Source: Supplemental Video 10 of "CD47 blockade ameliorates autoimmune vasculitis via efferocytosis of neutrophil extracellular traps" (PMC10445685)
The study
The authors examine how macrophages deal with dead or injured cells (efferocytosis) in this disease, and what part is played by CD47, a cell-surface "don't eat me" signal. They co-culture human macrophages with neutrophils or endothelial cells, with or without an antibody that blocks CD47.

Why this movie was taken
It belongs to the endothelial set (Videos 7-10). HUEhT cells, a human umbilical vein endothelial line, are labelled with CMFDA (green); human monocyte-derived, M1-activated macrophages are labelled with the membrane dye PKH26 (red). Necrosis is induced with 500 µM hydrogen peroxide for 4 h. Equal numbers of detached HUEhT and macrophages are mixed. The caption gives only the number; from the order, this is probably necrotic HUEhT pretreated for 30 min with anti-CD47 antibody (10 µg/mL), but the exact condition is unsure. Single panel, fluorescence time-lapse, one image every 7 min; the printed clock runs from 0:00:00 to 1:03:00 (h:min:s). No scale bar is shown.

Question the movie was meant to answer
Do red macrophages take up green endothelial cells during the first hour of co-culture, and if so, how many and when?

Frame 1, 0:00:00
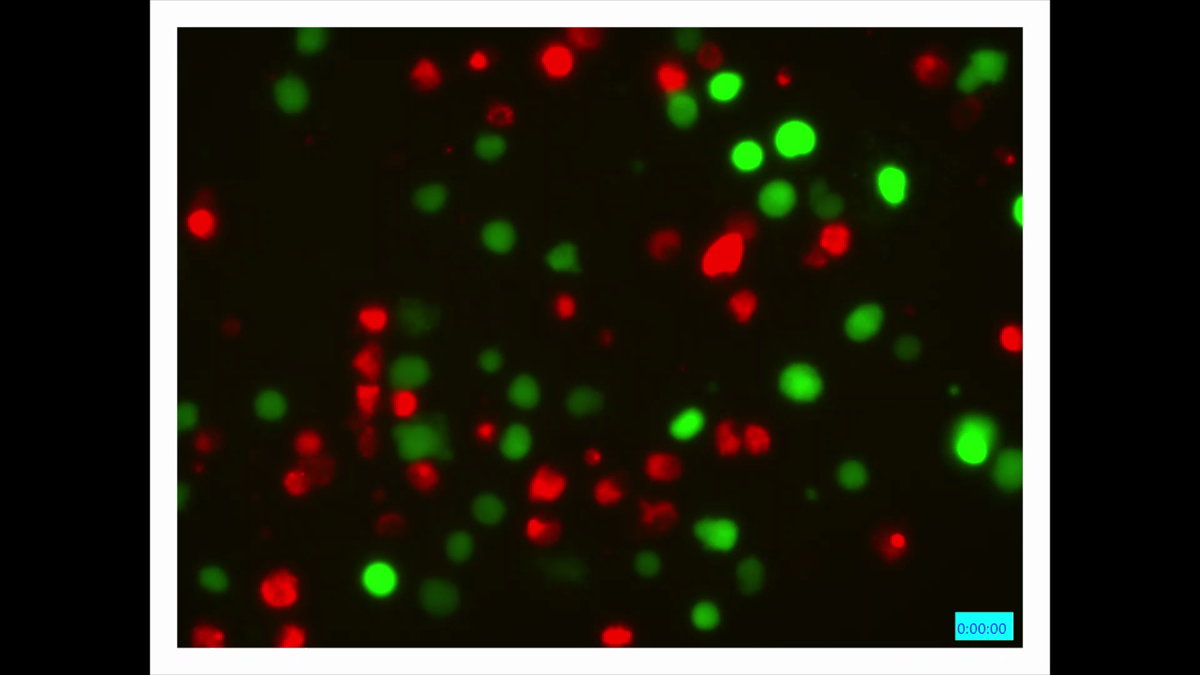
Two cell populations have just been brought together: M1-activated macrophages with PKH26 in their membranes, and detached HUEhT endothelial cells carrying CMFDA in their cytosol, probably made necrotic with peroxide. A macrophage normally clears a dead cell by touching it, reading "eat me" signals such as exposed phosphatidylserine, and driving an actin-rich cup around it. CD47 on the target opposes this by engaging SIRPα on the macrophage, which signals through SHP phosphatases to restrain engulfment. If this is the anti-CD47 condition, the experiment asks whether lifting that brake lets macrophages take up endothelial cells within an hour.

At time zero the populations are intermixed but largely separate, and I see no convincing CMFDA-filled body inside a macrophage. A few pairs already abut, notably in the macrophage cluster left of centre, but contact or overlap in a widefield view is not uptake. Most endothelial cells are round, as expected after detachment. Their CMFDA content varies widely; the dim ones may have leaked cytosol through damaged membranes, though uneven loading or focus could also explain it. PKH26 is patchy within many macrophages, probably reflecting dye in internalised membrane. Many targets match or exceed the macrophages in size, so whole-cell engulfment would demand extensive membrane.

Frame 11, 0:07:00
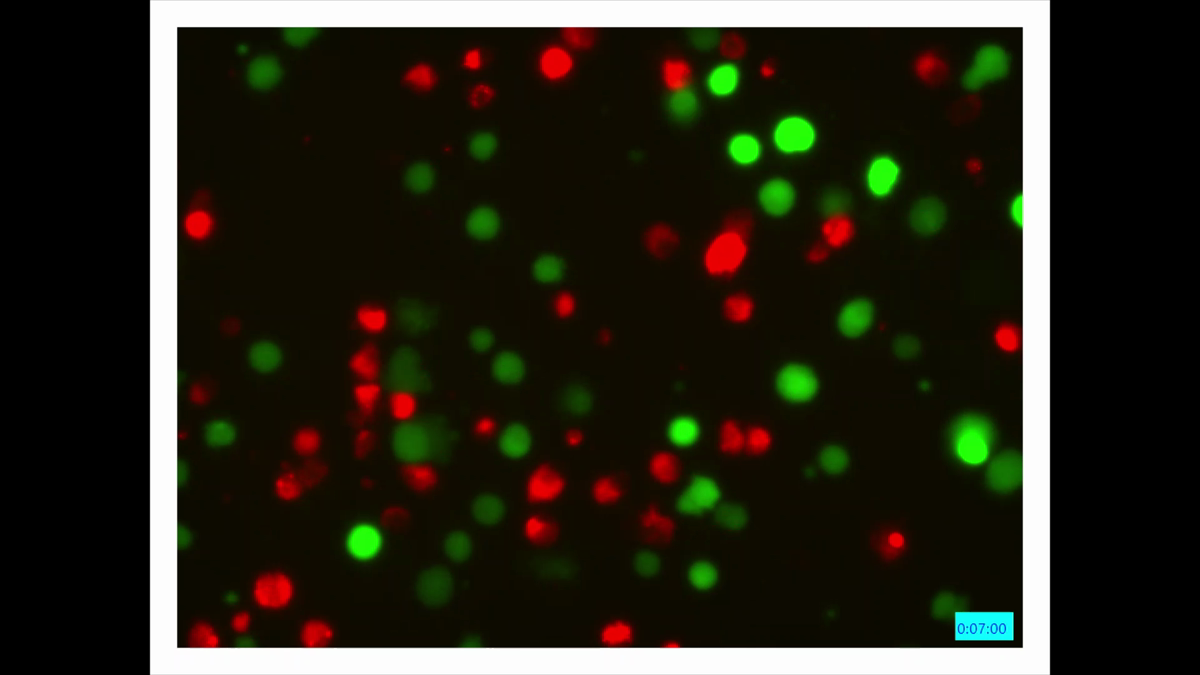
The macrophages are still at the encounter stage: after seven minutes I see no CMFDA-filled body enclosed by PKH26 membrane. Most macrophages hold their places, including the row left of centre, which suggests they have begun to adhere. Many endothelial cells shift, often in similar directions, so they are probably loose and carried by fluid or still settling, rather than crawling. These drifts bring targets into reach: a dim endothelial cell now abuts a macrophage pair in the upper right, and an earlier contact near the top persists. Neither macrophage shows a clear cup.

Beside the macrophage row, one endothelial cell loses its compact outline and much of its CMFDA signal. Membrane rupture with loss of cytosol would fit a necrotic cell, though defocus or movement of overlapping cells could look the same. No adjacent macrophage gains CMFDA, so this dimming is not evidence of uptake. The count remains zero.

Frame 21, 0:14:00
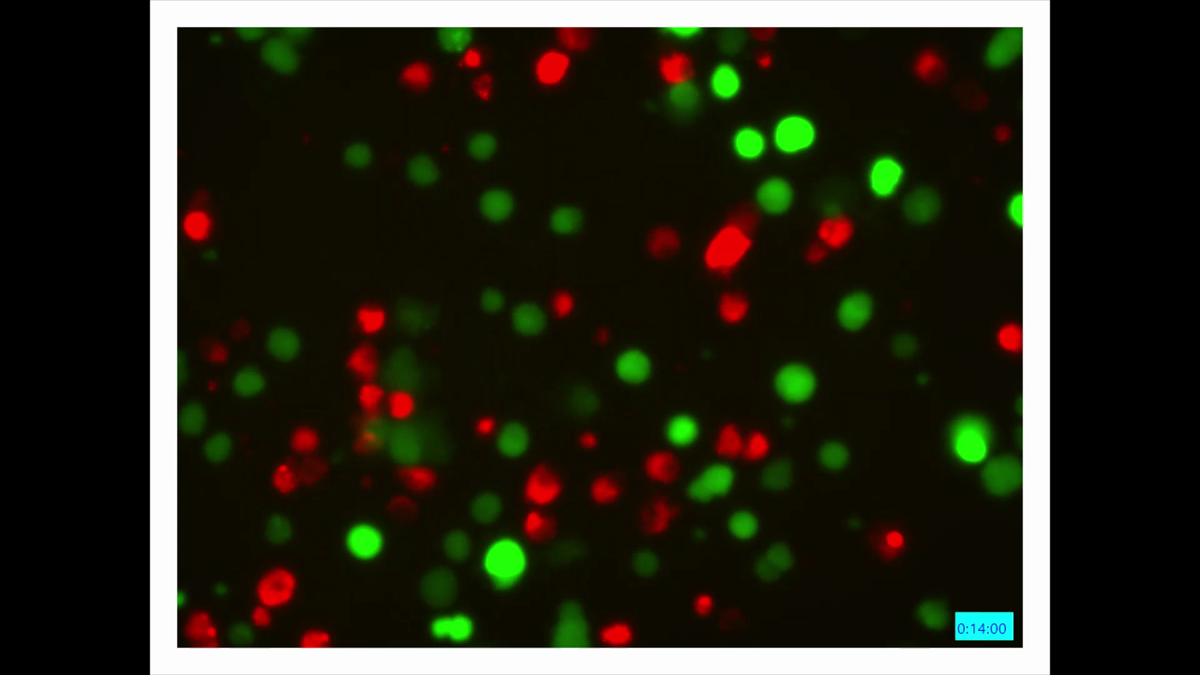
The first candidate for macrophage-target interaction now appears: at the lower end of the macrophage row, a macrophage that was PKH26-only at seven minutes shows mixed PKH26 and CMFDA signal. It lies against a large, dim endothelial cell, so it may be binding that cell, taking up a fragment, or simply sitting above or below CMFDA-labelled material. I see no enclosed CMFDA body or closed cup, so this is possible uptake, and the confirmed count stays at zero.

Elsewhere, many endothelial cells shift in a shared direction while most macrophages barely move, and bright targets newly enter the field. This supports passive transport of unattached cells, with encounter still limiting uptake. The endothelial cell beside the upper-right macrophage pair fades further, yet neither macrophage gains CMFDA; leakage or defocus explains this better than engulfment. The older contact near the top persists without a cup, showing that contact lasting minutes need not lead promptly to engulfment.

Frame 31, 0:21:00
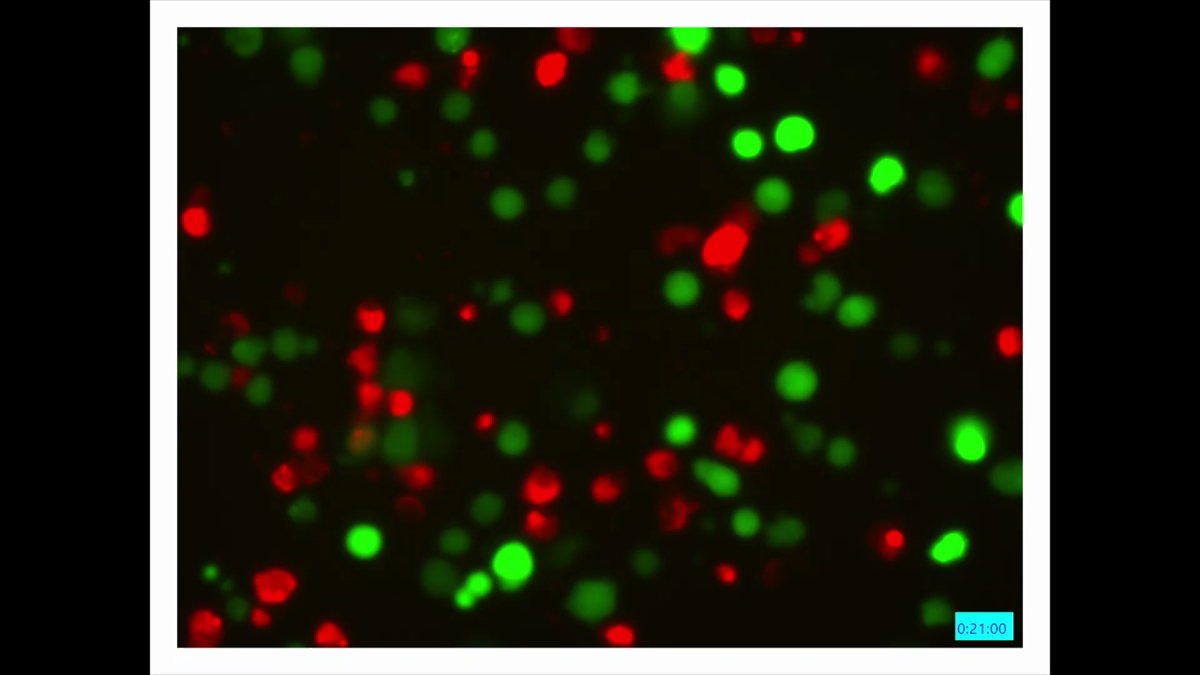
The one candidate for uptake persists: the macrophage at the lower end of the row still carries mixed PKH26 and CMFDA signal, now overlapping more completely across its body. Lasting seven minutes makes a chance pass by a drifting cell less likely and favours attachment or uptake of a fragment. It remains blurred, though, with no distinct enclosed CMFDA body, and a cell stuck above or below would look the same. The confirmed count stays at zero.

Elsewhere, macrophages are reshaping more than they are eating. One beside the large bright macrophage stretches toward it, and others become irregular, consistent with adhesion and probing. Endothelial cells keep drifting, and a two-lobed one turns without deforming much, as a passively carried cell would. A bright endothelial cell now reaches the macrophage in the old contact near the top, again without a cup.

One correction: the endothelial cell beside the upper-right pair is brighter again, so focus or cell replacement explains its fading better than leakage.

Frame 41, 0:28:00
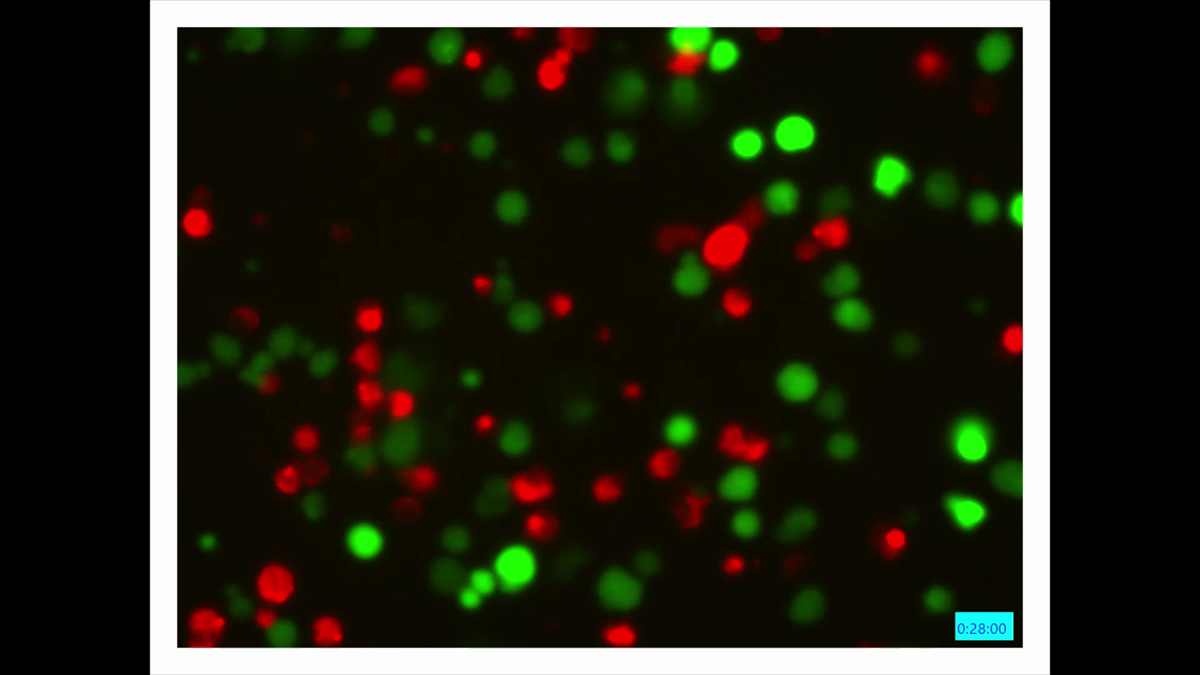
The best candidate for uptake comes apart. At the lower end of the macrophage row, the mixed signal resolves into a PKH26-labelled macrophage and a separate dim CMFDA body just below it. Engulfed cargo should stay with its eater, so the earlier overlap was probably a target lying above or below the macrophage, or loosely bound; my reading at 0:21:00 that persistence favoured attachment or uptake is weakened. The confirmed count stays at zero.

The closest contact is now near the top, where a macrophage broadens against a bright endothelial cell and their signals overlap at the border. This could be adhesion or an early cup, but glare from the bright target could also produce the overlap, and the target remains outside.

Endothelial cells keep drifting, and several change outline: an elongated one looks rounder, and a bright one near the right edge becomes pointed. Turning could explain both, so neither shows active movement. Encounters continue, but none visibly proceeds to engulfment.

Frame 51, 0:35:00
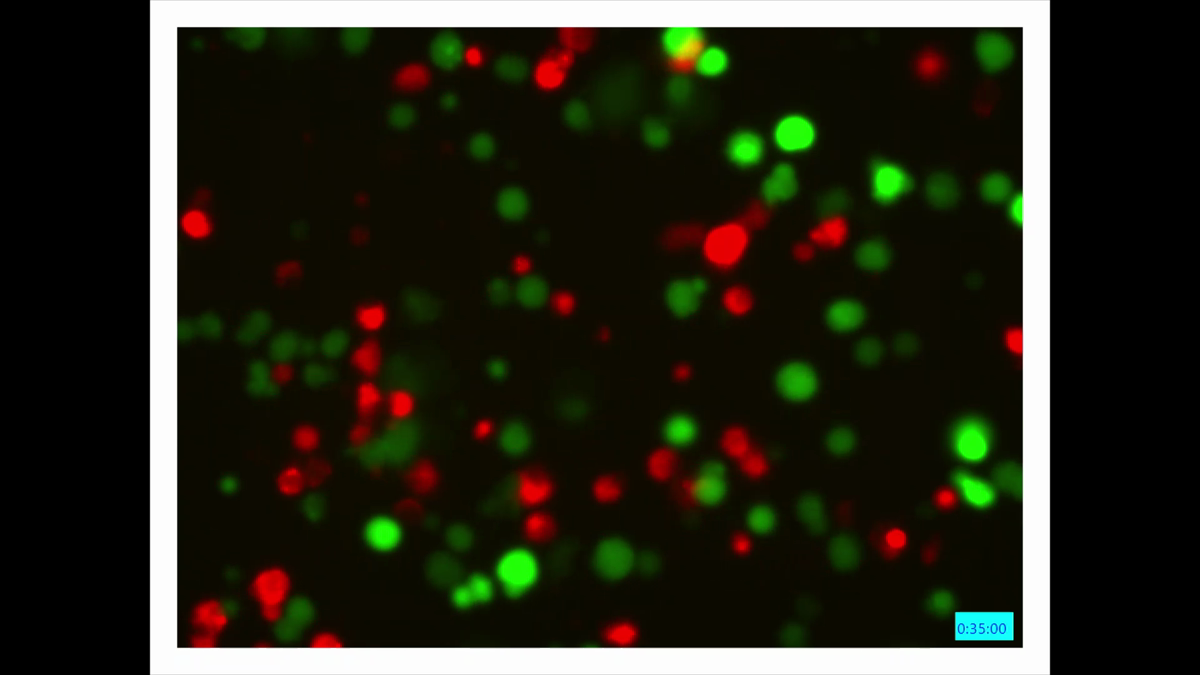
Macrophage-target contacts become closer, but none shows completed engulfment. Near the top, the PKH26-labelled macrophage elongates and about three quarters of it now overlaps the bright endothelial cell, against about a quarter at 0:28. Membrane spreading over the target, as in an early cup, is possible, but the target may simply have settled over the macrophage, and it still lies mostly outside. A second contact forms in the lower centre, where an endothelial cell shifts onto the irregular, patchy macrophage and their signals mix at the edge. The macrophage could be pulling it in, but mobile endothelial cells move in many directions during this interval, so passive drift explains the shift equally well.

In the far lower-left, a small, dim CMFDA body, about two thirds as wide as a typical endothelial cell, now touches the flank of a macrophage. The nearby joined macrophages become two rounder lobes but stay connected, so this is reshaping, not separation. Several small PKH26-labelled bodies travel with the drifting endothelial cells, and one now lies beside the pointed target near the right edge. This qualifies my earlier picture: some macrophages, or PKH26-labelled fragments, are also unattached and meet targets passively. The confirmed count stays at zero.

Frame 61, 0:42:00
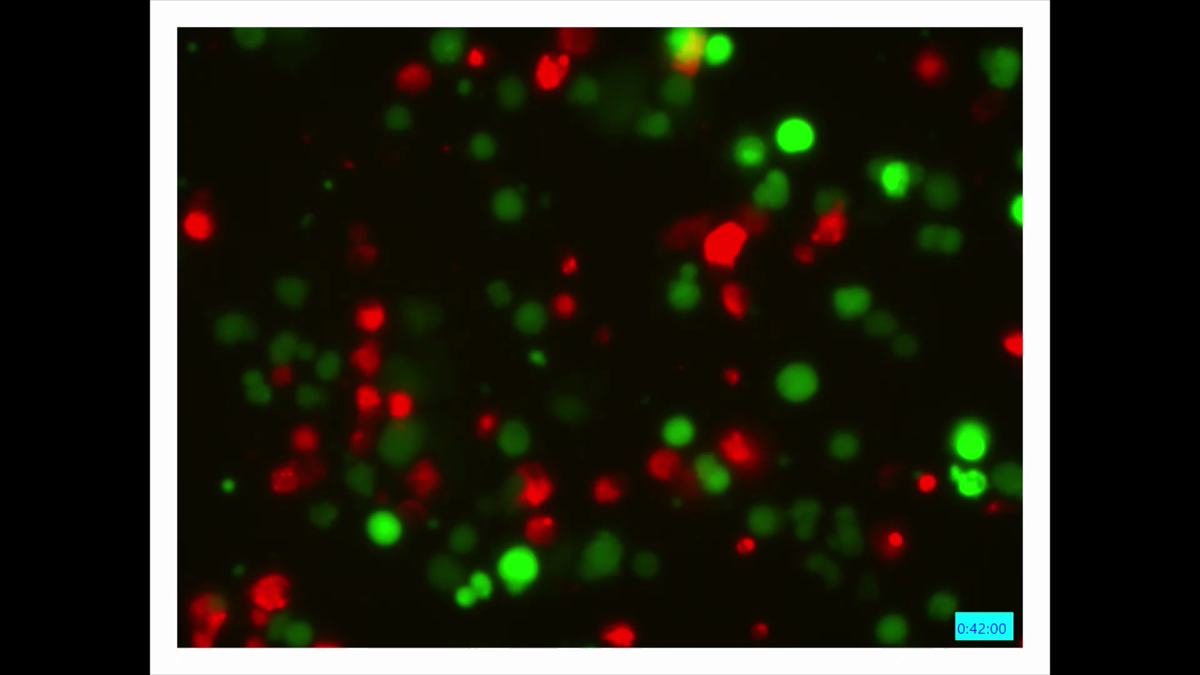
A small target begins to move onto a macrophage in the far lower-left: about half of its dim CMFDA body now lies within the PKH26 outline, where at 0:35 it only touched the flank. The macrophage spreads at the same time. Early engulfment of a small cell or fragment fits, but there is no clear enclosing rim, and the body could lie above or below.

In the lower centre, another macrophage changes from convex to concave where it faces a dim endothelial cell, with PKH26 extending above and below the target. That is the shape of a shallow phagocytic cup, though a cell pressed against a soft neighbour could look similar. The two-lobed cell nearby shows little mixed signal because the irregular macrophage beside it has blurred out of focus, so that contact cannot be judged.

Near the top, PKH26 and CMFDA overlap slightly more, and part of the target remains outside. The large, bright macrophage becomes angular, its neighbour elongates, and the upper-right macrophage sends an extension onto its dim endothelial partner, as adhering cells with active actin would.

The pointed endothelial cell near the right edge now looks lobed and its small PKH26-labelled neighbour sits farther off. Small CMFDA specks also appear elsewhere. Breakup of necrotic cells could explain both, though a focus shift could reveal existing debris. The confirmed count stays at zero.

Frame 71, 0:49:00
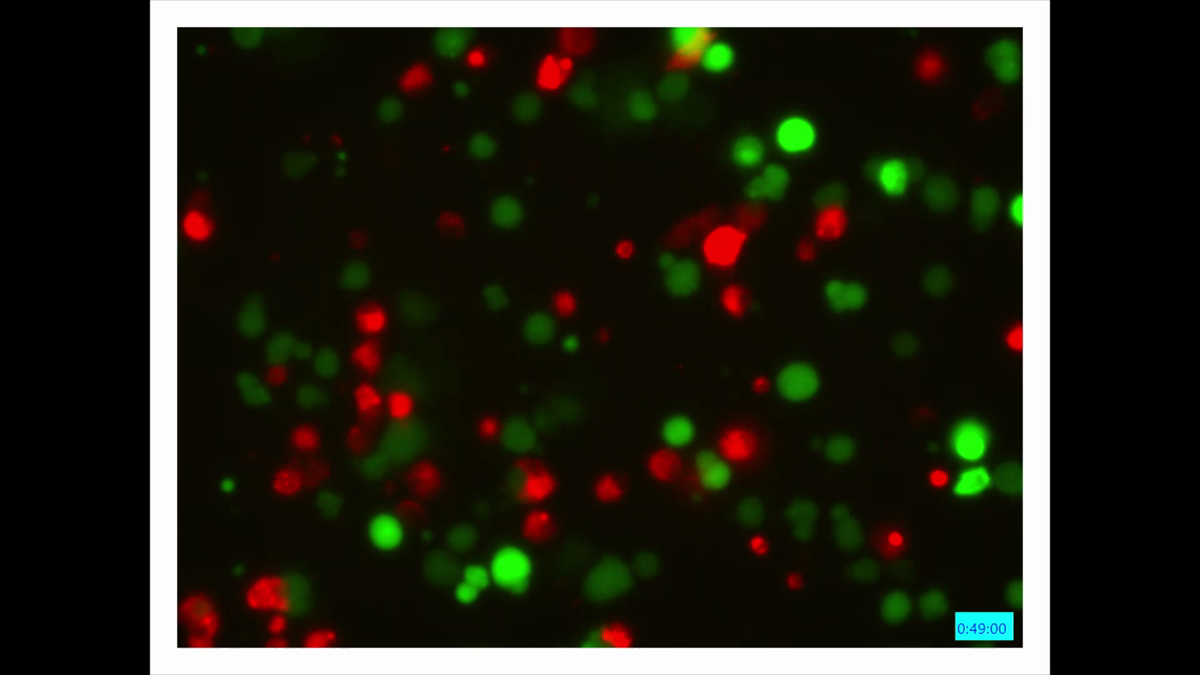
One macrophage has probably begun to take up a small target. In the far lower-left, the dim CMFDA body that half overlapped the macrophage at 0:42 now lies wholly within its PKH26 outline, and its signal is about half as strong. A body drawn inward from contact through overlap is the sequence expected of engulfment. Widefield depth is the main objection: the body could have slid above or below the macrophage, and no closed rim is resolved. I count this as one probable uptake, with zero confirmed.

In the lower centre, the patchy macrophage's hollow deepens slightly around its dim target, and the upper PKH26 arm reaches farther. This looks like a slowly advancing cup that remains open. Nearby, the two-lobed endothelial cell keeps its place between macrophages while unattached cells drift past, so weak tethering or trapping is possible.

Drift also brings new partners together: an endothelial pair now abuts the bright lower-left macrophage, and a target meets a macrophage at the bottom edge. Near the top, the macrophage stretches into a narrow band along its bright target without enclosing it. The upper-right macrophage withdraws its extension and rounds up, yet stays against its dim partner.

The ragged endothelial cell near the right edge looks compact again, so turning may explain its changes. Another, beside the upper-right macrophages, now has several lobes and separate-looking knobs, which fits breakup of a dying cell better, although an overlapping cell or fragment could contribute.

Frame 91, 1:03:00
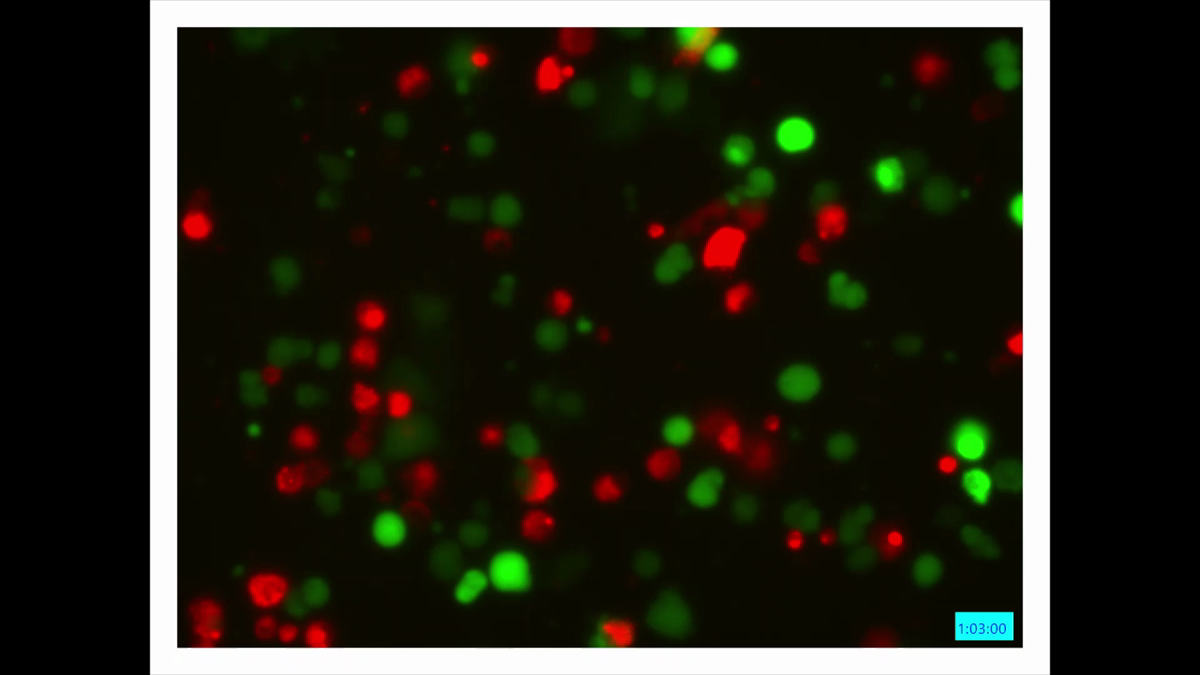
By the end of the hour, one small target still appears to be inside a macrophage while most whole-cell contacts have stalled or come apart. The CMFDA body in the far lower-left stays within the PKH26 outline at 0:56 and 1:03 but becomes very faint. Retention with its eater supports uptake. Its CMFDA falls faster than in stationary endothelial cells, so bleaching alone is unlikely; sinking out of focus or quenching in an acidic phagosome could explain it. In epithelial cells, fluorescein-labelled beads dim over 3-5 min as their phagosomes acidify (PMC2699028). No closed rim is resolved, so it remains probable.

In the lower centre, the patchy macrophage curves farther around its dim target at 0:56, and PKH26 covers more of the target by 1:03, but the cup stays open. At the bottom edge, CMFDA signal spreads across the whole macrophage at 0:56, then drops by more than half as the target again lies mainly alongside. That reversal suggests overlap, not completed engulfment.

The top contact, the upper-right pair and a small PKH26-labelled cell beside a two-lobed target on the left also last without enclosure. The two-lobed lower-centre cell turns and shifts clear after 0:56, and the lower-left macrophage parts from its pair, so those associations were weak. The lobed endothelial cell beside the upper-right macrophages separates into a rounded body and smaller pieces, possibly fragmentation.

The final count is one probable uptake and none confirmed. Without a known condition, this cannot reveal whether CD47 blockade had any effect.

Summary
Macrophages clear dead cells in steps: meeting, binding, recognition, cup closure and digestion. CD47-SIRPα signalling can restrain engulfment, and this movie probably tests its blockade. At 0:00 the PKH26-labelled macrophages and CMFDA-labelled endothelial cells are mixed but mostly separate. About two thirds of macrophages hold nearly still in each interval, whereas endothelial cells move more and new ones enter, so targets probably arrive passively. Mixed signal in the macrophage row at 0:14 and 0:21 resolves into two bodies at 0:28, so it was not convincing uptake. The strongest candidate is in the far lower-left: a small CMFDA body touches a macrophage at 0:35, half overlaps it at 0:42 and lies wholly within its PKH26 outline from 0:49 to 1:03, becoming faint. In the lower centre, a macrophage grows concave around a dim target from 0:42, like a slow, open cup. Near the top, about three quarters of a macrophage overlaps a bright target from 0:35 onward without enclosing it. An upper-right contact lasts from 0:07 to 1:03 without uptake. Meeting and binding are therefore common, one small target is probably internalised, and whole-cell engulfment is not seen. For large targets the slow step probably lies after contact, in recognition or cup closure.

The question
The movie answers it partly. I count one probable uptake, of a small endothelial cell or fragment, first fully within the macrophage outline at 0:49, and zero confirmed. The 0:35, 0:42, 0:49 and 1:03 images show the sequence. The main doubt is depth: widefield images cannot show whether the body is inside, above or below. In companion Video 9, a PKH26-labelled cell overlaps a larger CMFDA body for about half an hour and then separates, so persistence alone is not proof. Here the whole body moves within the outline, which is stronger but still not decisive. The bottom-edge contact shows the same caution: CMFDA covers the macrophage at 0:56 and recedes at 1:03. Images every 7 min could miss small or brief uptake. The uncertain condition means this movie cannot show whether CD47 blockade changes uptake, nor exclude later engulfment.

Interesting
1. CMFDA fades unequally. Unsaturated stationary endothelial cells lose about half their signal in the hour, and one beside the macrophage row loses about three quarters, with the sharpest early drop by 0:07. Stationary cells in the companion movies also fade, so bleaching probably explains much of it; leakage through damaged membranes could add to it. The brightest cells are saturated, which hides their loss, so brightness is not proof of an intact membrane. Test with propidium iodide and annexin V on the same cells.

2. Lobed or paired endothelial bodies rise from about 5% of those measured up to 0:14 to roughly 20-30% in most images from 0:21. One round cell beside the upper-right macrophages becomes lobed by 0:35 and separates into pieces by 1:03. Fragmentation could make bite-sized targets, and the one probable uptake is of a small body; clumping or overlap could also explain the shapes. Confidence is moderate for the rise, low for its cause. Test with confocal stacks and endothelial cells cultured alone.

3. The large bright macrophage's neighbour elongates from 0:21 and forms a thin arc by 1:03, while a nearby endothelial pair touches the large cell at 0:56 and moves off by 1:03. This could be macrophage-macrophage adhesion or migration. The shape change is fairly clear, its purpose is not. Test with actin imaging and integrin blockade.

